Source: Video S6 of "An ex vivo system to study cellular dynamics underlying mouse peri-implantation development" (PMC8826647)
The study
The authors culture mouse embryos in a 3D Matrigel-collagen gel (3D-geec) through the stages around implantation, film them by light-sheet microscopy, and study cell behaviour and interactions between the epiblast (the tissue that forms the embryo proper) and extra-embryonic tissues.

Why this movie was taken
It is part of the basic description of epiblast cell dynamics during the first day or so of culture. Blastocysts were recovered at E4.5, their mural trophectoderm was cut away, and they were embedded in gel; no other treatment is stated. The embryo carries two reporters: Ezrin-mCherry (green), used to mark the apical domain of cells, and mG, membrane-targeted GFP (magenta), which outlines cells. Ezrin-mCherry is driven by the general CAG promoter, so signal is not restricted to the epiblast. Single panel; tissues are not labelled. The printed clock (hours:minutes of culture) runs from 06:00 to 28:00; 89 frames imply about 15 min per frame, although the general methods state 20 min. Scale bar 50 µm.

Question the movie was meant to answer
Where is the Ezrin signal in the epiblast over time, and how do its distribution and the shape and arrangement of the cells change, if at all?

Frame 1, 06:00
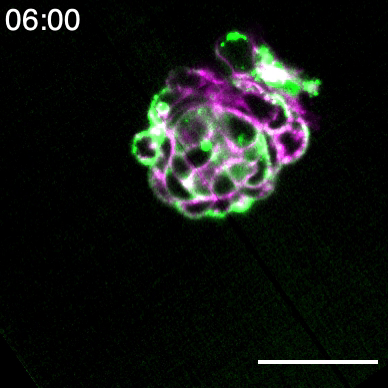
This is a late mouse blastocyst, about 75 by 60 µm without the loose debris, in which three tissues normally cooperate. The epiblast will form the embryo proper, the primitive endoderm covers it on the side of the former cavity, and the polar trophectoderm caps the opposite side. From other work, basement membrane around the epiblast signals through integrins to polarise its cells, so that their apical ends gather centrally in a rosette where a lumen later opens (PMC3991392). Ezrin ties apical membrane to cortical actin, so its reporter can show whether and where such a domain forms, while mG shows cell shape.

At 6 h, the inner cells, probably epiblast, form a compact group, about 45 µm across, of rounded to polygonal cells enclosed by flatter outer cells. The thin layer on the lower side is probably primitive endoderm; the larger cells at the opposite pole are probably polar trophectoderm, although no lineage marker confirms this. The outer cells already look polarised, with Ezrin strongest on stretches of their free surface. Inside, Ezrin is weaker and scattered between cytoplasm, contacts and a few spots. The bright round spot near the middle could be an early apical focus, but its compact, isolated form fits a vesicle or cell fragment equally well. The inner cells neither converge on one point nor surround a clear lumen. Intensely labelled material outside the trophectoderm pole is probably damaged or dying cells, perhaps from the cut.

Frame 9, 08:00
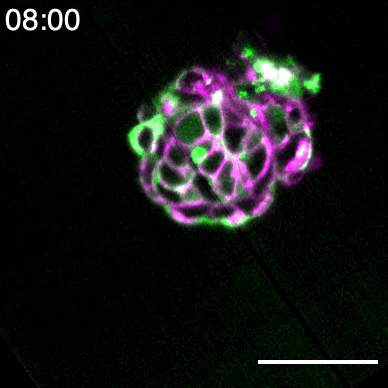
The inner cells, probably epiblast, keep changing shape and neighbours, and some may be starting to orient toward the centre. From about 06:45, cells beneath the trophectoderm look narrow and columnar, and by 08:00 several elongated cells taper toward a shared central region. This could be early rosette formation, but motile cells passing through one optical section could look similar, and no lumen is visible.

Ezrin has not formed a continuous central domain. Its bright spots multiply, shift and change shape, and at 08:00 the largest is a solid, rounded body about 7 µm across. Such mobile bodies suit vesicles or cell fragments better than a stable apical surface, although smaller foci at contacts could still be apical precursors.

Ezrin persists on parts of the lower layer's free surface. On the flank, the protruding round cell becomes angular and broadly attached, probably by spreading. Beyond the trophectoderm, a swollen cell shrinks and fragments, supporting cell death there.

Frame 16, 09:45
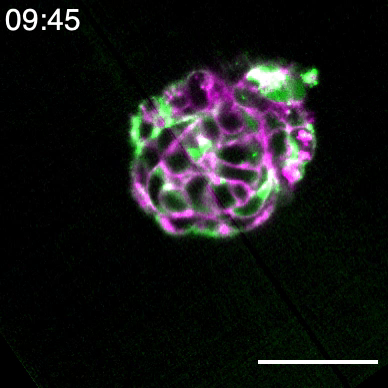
The inner cells, probably epiblast, now look more convincingly polarised in shape. By 09:15 several are wedges whose narrow ends meet near the middle, and at 09:45 a row of elongated cells still points inward from the flank. This strengthens the case for early rosette formation, but it is one-sided: cells on the opposite side stay rounded or polygonal, and no clear lumen has opened.

The brightest Ezrin lies beside the point of convergence, yet remains a compact body until 09:30. By 09:45 it is an irregular patch overlapping mG. It could be apical material gathering, but a rounded cell with internal Ezrin spots at 08:30 and a small body enclosing a bright inclusion at 09:15 also suit dying cells or engulfed debris.

On the left flank, the attached cell flattens further, with Ezrin along its free surface. Opposite, the dense mG-rich body under an outer cell's free surface breaks into separate clumps by 09:45, with an Ezrin-rich band beside them. The surface is still closed around the upper clumps, so a dividing cell sharing out its membranes fits as well as a dying one.

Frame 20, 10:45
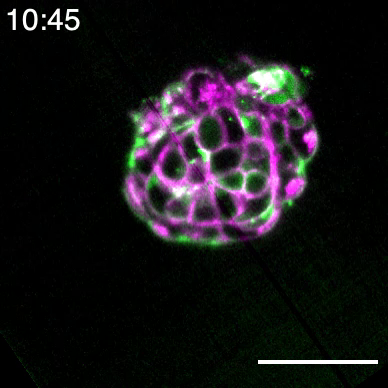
The inner cells, probably epiblast, now converge from more than one side, so the rosette-like arrangement is less one-sided than at 09:45. By 10:30 to 10:45, wedge-shaped cells above the lower layer narrow toward a central mG-rich meeting point, and smaller cells reach it from the right flank. No lumen is visible.

Ezrin has not settled at that point. The compact central patch is gone from this section by 10:00, which argues against a stable apical domain and favours a mobile body or fragment. Instead, Ezrin spots line a contact above the meeting point at 10:30 and form a short wedge at a cell junction by 10:45, while another patch persists on the lower left. These contact-associated foci are better candidates for apical precursors, though they lie roughly 12 µm from the convergence.

The slab-like cell on the right flank is replaced by two smaller, side-by-side cells with similar cytoplasmic Ezrin by 10:30, probably daughters of a division, although cells moving into the section could look the same. In the outer layer beside them, the broken mG body of 09:45 is followed by 10:15 by two neighbouring mG bodies under intact, Ezrin-lined free surfaces. That fits division or local remodelling better than death.

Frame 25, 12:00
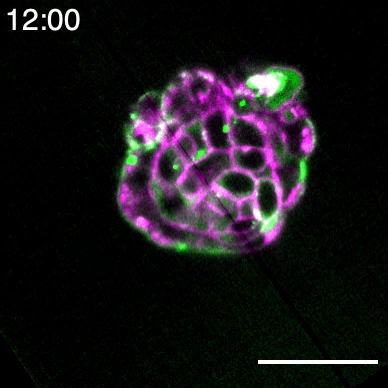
The rosette-like arrangement of the inner cells, probably epiblast, does not hold in this section. The lower wedges still meet centrally at 11:00 to 11:15, but by 11:45 to 12:00 broad polygonal cells occupy the middle and the lower cells have blurred outlines. The cells may have exchanged neighbours, or they may have tilted so that the section now grazes them. Either way, the convergence is not yet a stable, lumen-bearing rosette.

Ezrin is equally unsettled. The junctional wedge I favoured at 10:45 becomes a rounded body, then lines one side of a cell at 11:30, and is reduced to a spot at shifting corners by 12:00; the lower-left patch also fades. This weakens my reading of both as apical precursors and suits mobile, Ezrin-rich vesicles or transient cortical patches. The strongest inner signal now lies at the lower right, against the outer layer, where a basal side would be expected.

The probable daughters on the right flank look larger, with less cytoplasmic Ezrin; growth or a different section level could explain this.

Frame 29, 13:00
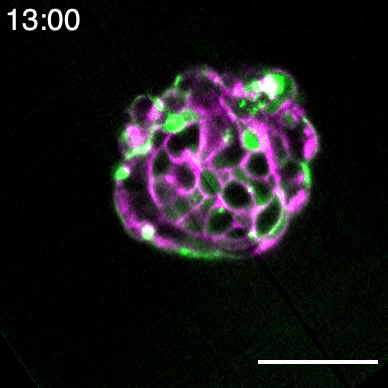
The inner cells, probably epiblast, return to a rosette-like arrangement: by 12:15 to 12:30 sharply outlined wedges above the lower layer taper toward the centre again. So fast a recovery suggests that much of the loss I described at 12:00 was tilt or focus rather than lasting neighbour exchange. By 13:00 a small oval profile occupies the meeting area. Its diffuse Ezrin resembles cytoplasm, so it is more likely a cell tip than a lumen.

Ezrin now touches the convergence, but briefly. Spots also rich in mG lie beside it at 12:45, and a smaller focus sits at the inner end of a lower cell at 13:00. These could be early apical patches, though none persists in place.

The strongest new Ezrin lies at the border with the trophectoderm: a flat body appears at 12:30 and thickens, and a compact one about 7 µm across joins it by 13:00. Both could be shrinking cells, engulfed fragments or cells entering the section. At the lower right, Ezrin remains along the outward-facing edge, opposite the centre.

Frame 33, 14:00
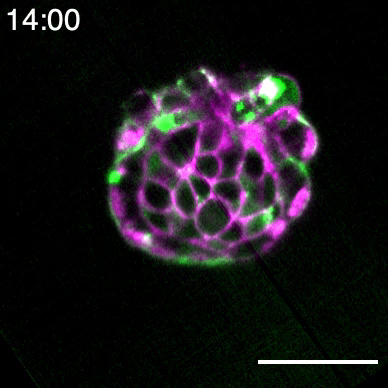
The inner cells, probably epiblast, keep converging, but still without a stable apical domain. A broad mG-rich zone at the centre from 13:15 narrows to a compact node by 14:00, where a large wedge beneath the trophectoderm meets cells from the left and below. This suggests tightly packed cell tips, though obliquely cut membranes could add to it.

Ezrin visits this region only briefly: it lines a contact leading toward the node at 13:30, then sits with mG in a spot just below it at 13:45. By 14:00 only faint specks remain. The oval profile is lost by 13:30 without leaving a cavity, supporting a cell tip over a lumen.

Below the node, a cell about 14 µm across is round at 14:00, with faint Ezrin filling its interior evenly. It is probably rounding for mitosis, with nuclear and cytoplasmic contents mixing, although chromosomes are unlabelled.

At the trophectoderm border, the compact Ezrin body leaves the section by 13:15. The flat one persists and transiently shows a dark vacuole, suiting a cell handling debris or degenerating.

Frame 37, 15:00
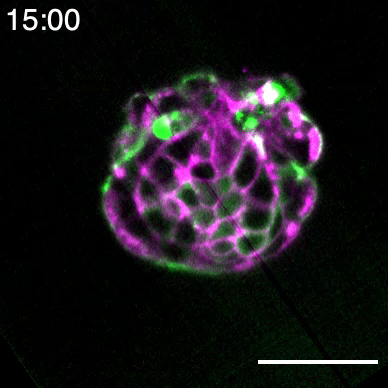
The inner cells, probably epiblast, keep rearranging, and some are probably dividing. The round cell below the node is gone by 14:15, with narrower cells in its place, which fits division, though I cannot pair the daughters. A second cell, on the left, rounds to about 14 µm by 14:30; a smaller profile lies there at 14:45. By 15:00 small polygonal cells crowd the lower half, through division, oblique sectioning or both.

The mG-rich node persists off-centre through 15:00 with little Ezrin and no cavity. It therefore marks packed membranes, but not yet an established Ezrin-rich apical domain. At the lower right, the bright Ezrin patch gives way by 14:45 to a rim along a cell's outer and side borders, then weakens, suggesting redistribution within the cortex or a change of section.

A new Ezrin- and mG-rich streak forms at the trophectoderm-side end of a tapered cell, away from the node. The nearby rounded Ezrin body stays beside paler cytoplasm, still fitting an inclusion or a degenerating cell. The lower layer retains Ezrin on its free surface.

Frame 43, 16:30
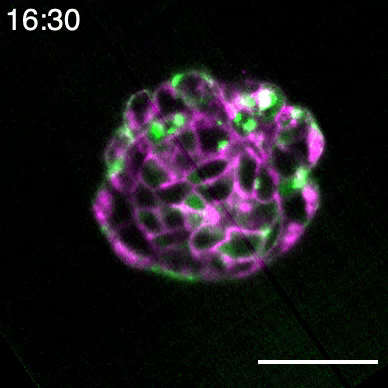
The inner cells, probably epiblast, keep rounding up and rearranging, so they have not settled into a fixed rosette. The off-centre node dissolves by 15:30, and from 15:45 a different mG-rich zone lies lower in the group. Cell tips may meet again there, but obliquely cut membranes could look similar, and no lumen is visible.

Several cells become nearly circular and about 14 µm across, probably for mitosis: one centrally at 15:30, one on the right at 16:00 and one on the left at 16:15. By 16:30 two narrow cells lie where the right one was, perhaps daughters. Such divisions would repeatedly disturb convergence.

Ezrin still builds no shared central domain. Spots scattered inside the right-hand round cell give way to one focus near the contact between the two narrow cells, a possible division remnant or apical precursor. The small Ezrin-filled profile beside the mG-rich zone at 16:30 looks like cytoplasm in a cell tip.

The trophectoderm-side streak fades, while the rounded body there becomes smaller, separate pieces, favouring debris breakdown.

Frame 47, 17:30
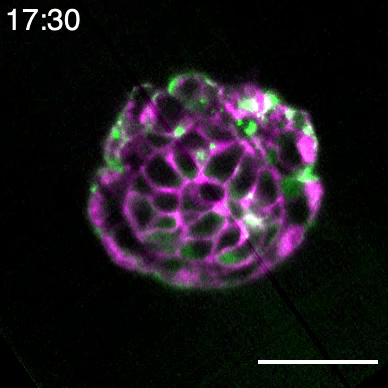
The inner cells, probably epiblast, regain a clearer radial order, and Ezrin forms its most persistent inner focus so far. By 17:00 wedges from the left and below taper to an off-centre mG-rich node. By 17:30 elongated cells on the trophectoderm side narrow to a second node, so the cells have more than one meeting point.

A cell about 17 µm across on the right is nearly circular at 16:45, probably in mitosis, and is gone by 17:00. An elongated Ezrin- and mG-rich patch appears where it lay and stays among narrow cell ends through 17:30. Apical material may be gathering between new daughters, as other epithelia can do around the midbody. A division remnant or debris remains possible, since I cannot pair the daughters.

The dark oval between the nodes lacks an Ezrin rim, so it is more likely cell interior than a lumen. The Ezrin spot at a cell tip on the trophectoderm side disperses within 30 min, a contrast with the right-hand patch.

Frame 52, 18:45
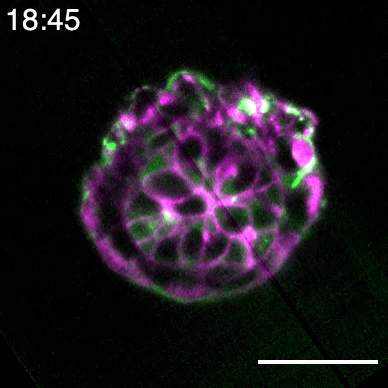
The inner cells, probably epiblast, reach their most complete rosette-like order so far. From 18:15 the separate nodes give way to a more common focus, and by 18:45 wedge-shaped and oval cells radiate from a central mG-rich node on most sides. Tightly packed cell tips probably make the node. It has no open lumen; the dark oval beside it lacks an Ezrin rim and looks like a cell interior.

Ezrin gathers near this convergence without filling it. The right-hand patch shrinks by 17:45 to a compact, mG-rich spot, then persists as a smaller spot roughly 8 µm from the node. This long-lived focus could be an apical precursor, but its compaction also suits a midbody remnant or debris. A new Ezrin spot at 18:45 marks the inner tips of wedges on the left.

At the lower right, a cell rounds to about 15 µm by 18:00, with even internal Ezrin. By 18:15 a thick mG-rich band replaces it, with smaller cells alongside, probably a new contact between daughters. Convergence continues despite this probable division.

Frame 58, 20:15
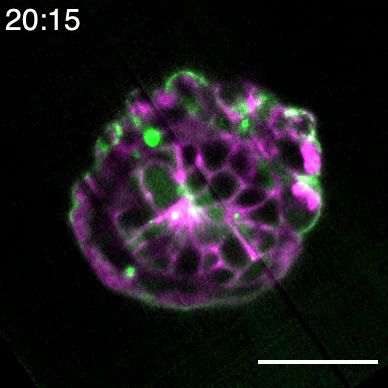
The inner cells, probably epiblast, now bring Ezrin into the convergence itself, the best evidence yet for a shared apical domain. The node broadens at 19:00, and by 19:15 Ezrin- and mG-rich spots gather where wedge tips meet. By 19:45 slender cells radiate on most sides, and these spots partly surround a profile only a few micrometres wide. Its interior is not clearly dark, so a cell tip is as likely as a nascent lumen. Overlapping signal still marks the node at 20:15, suggesting that apical membrane and cortex are concentrating there, although packed membranes contribute.

A separate Ezrin focus, probably the long-lived right-hand one, brightens at wedge tips by 19:30, then dwindles to a small spot, so the domain is not yet unified.

Beside the node, a cell swells to about 14 by 20 µm with even internal Ezrin from 20:00, probably rounding for mitosis near the presumptive apical side. Trophectoderm-side cells meanwhile look more polygonal, through rearrangement or tilt. New compact Ezrin bodies near the outer layers are probably debris.

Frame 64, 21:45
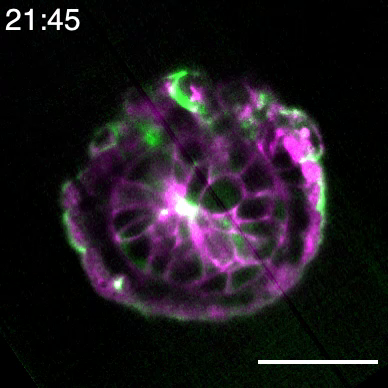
The inner cells, probably epiblast, now share one dominant Ezrin-rich domain, the strongest case so far for a common apical centre. Ezrin and mG condense where the cell tips meet by 20:30 to 20:45, into an elongated patch about 14 by 7 µm that holds through 21:45. The right-hand focus is no longer distinct by 20:45; it may have joined this domain, dispersed or left the section. Wedges radiate from the patch on most sides at 20:45 to 21:15, as in a rosette. No lumen is resolved, though the intense signal could hide a narrow one.

The swollen cell beside the node gives way to narrower cells by 20:45, probably through division. By 21:45 another cell, about 17 µm across, is round against the patch. Its even internal Ezrin, without a bright rim, suggests mitosis near the apical side rather than a lumen. The domain therefore survives probable divisions.

The flanking outer layer keeps Ezrin on its free surface, opposite in orientation to the inner cells. On the trophectoderm side, a rounded cell acquires a thick Ezrin crescent by 21:30, perhaps while degenerating.

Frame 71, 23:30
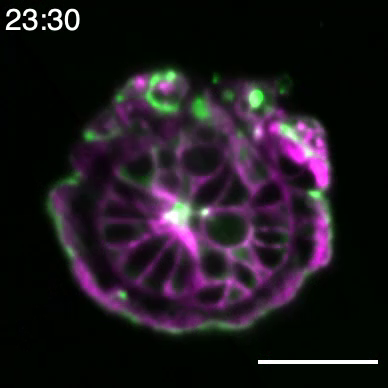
The inner cells, probably epiblast, keep their shared apical centre while packing around it more regularly. The Ezrin- and mG-rich patch stays where cell tips meet and lengthens to about 20 by 10 µm by 22:30 to 23:15, as if more apical membrane were being added or more cell tips were joining. At 23:30 it looks only about 11 µm across, but the image itself becomes smoother in that frame, so neither this shrinkage nor the crisper outer Ezrin rim need be biological.

By 23:30 long, narrow wedges, some about 30 µm, radiate from the patch on the left and below, as expected if each cell anchors a narrow apical end centrally. The trophectoderm side remains more polygonal.

The round cell beside the patch is replaced by smaller profiles by 22:00, supporting division, and another about 18 µm across is round there at 23:30, with faint, even internal Ezrin. A domain that outlasts such turnover is probably maintained by many cells. The dark oval against it at 22:15 to 23:15 has Ezrin only on the patch-facing side and is about as dark as other cell interiors, so it is more likely a cell than a lumen.

A small Ezrin spot extends beside the patch at 23:15 and is separate by 23:30, perhaps an apical junction or midbody remnant.

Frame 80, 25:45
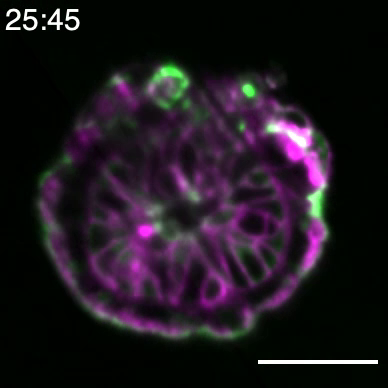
The inner cells, probably epiblast, now appear to open a lumen at their shared apical centre, supporting the earlier reading of the Ezrin patch as an apical domain. By 24:00 Ezrin stretches along a contact beside the patch, where the separate spot lay, which favours apical membrane over a midbody remnant there. From 24:15 to 24:30 the solid patch gives way to Ezrin-lined outlines around a small dark space, about 10 µm across; neighbouring dark profiles without an Ezrin lining are probably cells. By 25:15 the space is a clear single cavity about 14 µm across, darker than the Ezrin-containing cytoplasm around it, and by 25:30 it reaches roughly 20 by 14 µm. One space enlarging fits this section better than several merging, though a shift in section could contribute.

Ezrin lines the cavity unevenly, strongest on one side at 25:15 to 25:30, and is dimmer overall by 25:45, probably as the apical surface spreads or changes focus. In other epiblast work, a single central lumen forms by hollowing, with apical membranes probably pushed apart by anti-adhesive podocalyxin (PMC3991392). Slender cells radiate around most of this cavity, their narrow ends facing it, like an early epithelium.

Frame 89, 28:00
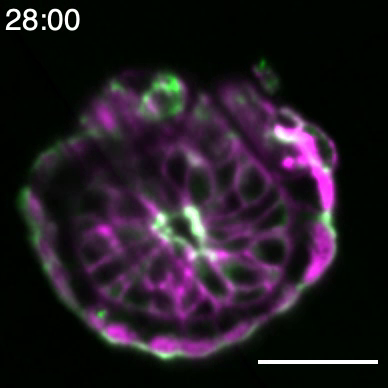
The inner cells, probably epiblast, keep a lumen open through the end of the movie, and Ezrin becomes concentrated on the membrane facing it. At 26:00 to 27:30 Ezrin is strongest at separate points where neighbouring cells meet the cavity, perhaps at apical junctions. By 28:00 it forms an almost continuous rim, thickest on two opposite sides. The embryo's overall Ezrin signal barely changes meanwhile, so this recovery suggests that the 25:45 dimming was a focus change or temporary redistribution rather than lasting dilution by a spreading surface.

The cavity does not expand further. In this section it narrows from about 14 µm across at 25:45 to 9 to 10 µm by 26:45 and stays near 10 µm to the end. The thicker apical rim, a tilt of the section, or real partial closure as cells pack in could each explain this. Its surface is therefore maturing while its volume shows no sign of growth, although one section cannot measure volume.

Slender cells still point toward it, but small polygonal profiles crowd below by 28:00, through division, rearrangement or oblique cutting. The outer layer keeps Ezrin on its free surface. Over the movie, inner Ezrin passes from scattered, mobile spots to a shared apical patch, then a lumen lining.

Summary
The inner cells, probably epiblast, turn from an unordered cluster into a rosette-like epithelium around a lumen, while the embryo's section widens from about 75 to 130 µm and the inner group itself from about 45 to 90 µm. From other work, basement membrane orients such cells so that their apical ends meet centrally (PMC3991392), and Ezrin there links membrane to cortical actin. From 06:00 to about 16:30, wedge-shaped cells converge and lose convergence repeatedly, while probable divisions and shifts of section disturb the pattern. Inner Ezrin is then scattered and mobile, some of it probably in debris. Convergence becomes more complete by 18:45. Ezrin joins it from 19:15 and dominates one shared patch by 20:45, which lengthens from about 14 to 20 µm and outlasts several probable divisions. From 24:15 the patch gives way to a small Ezrin-lined space, which is a clear cavity by 25:15 and widest at 25:30. It then narrows in this section to about 10 µm, while Ezrin comes to line it almost continuously by 28:00. The outer cells carry Ezrin on stretches of their free surface throughout, so they are polarised outward while the inner cells become polarised inward.

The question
The movie answers it partly: the overall sequence is clear, the details are not. Inner Ezrin begins as scattered spots (06:00, 12:00, 16:30), collects where cell tips meet (20:15, 20:45 to 23:30), then lines a lumen (25:15 to 25:30, 28:00). The cells change from rounded or polygonal to wedges and long, narrow cells arranged radially, most clearly at 18:45, 23:30 and 28:00, although some polygonal profiles remain. Convergence precedes the stable Ezrin patch in this section. Epiblast identity is inferred from position, single cells cannot be followed, and one optical section of one embryo cannot fix exact onset times or separate every rearrangement from tilt. The image also becomes smoother at 23:30, so Ezrin brightness and patch size cannot be compared safely across that time.

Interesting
1. Several Ezrin foci precede the single patch (17:00 to 20:45). Cells may first make local apical sites, perhaps after division, that later merge. In cultured mouse embryonic stem cells, E-cadherin adhesion can centralise the apical site without division, with division as a second, overlapping route (PMC9753465). I am unsure, because foci could also disperse or leave the section. Volumetric tracking with podocalyxin, PAR6 and midbody markers would test this.

2. Large round cells repeatedly appear beside the apical centre (20:15, 21:45, 23:30) and give way to narrower ones. They may divide apically, letting the epithelium grow without losing its centre. In older epiblast, nuclei move to divide near the apical surface, and similar movement is reported at E5.5 before the tissue is pseudostratified (PMC3704669). Mitosis is likely; its apical bias is only suggestive. An H2B reporter could map division sites, and brief mitotic arrest could test the effect on the patch.

3. Outer cells gather dense mG-rich bodies near their free surface (from about 06:30 on one flank, more widely later, prominent at 28:00). In visceral endoderm, large apical vacuoles with lysosomal character serve endocytosis (PMC9365772), so these may be endocytic membranes. I am moderately unsure, since some flank cells may be trophectoderm or dying. Dextran uptake with GATA6 and LAMP1 staining would test it.

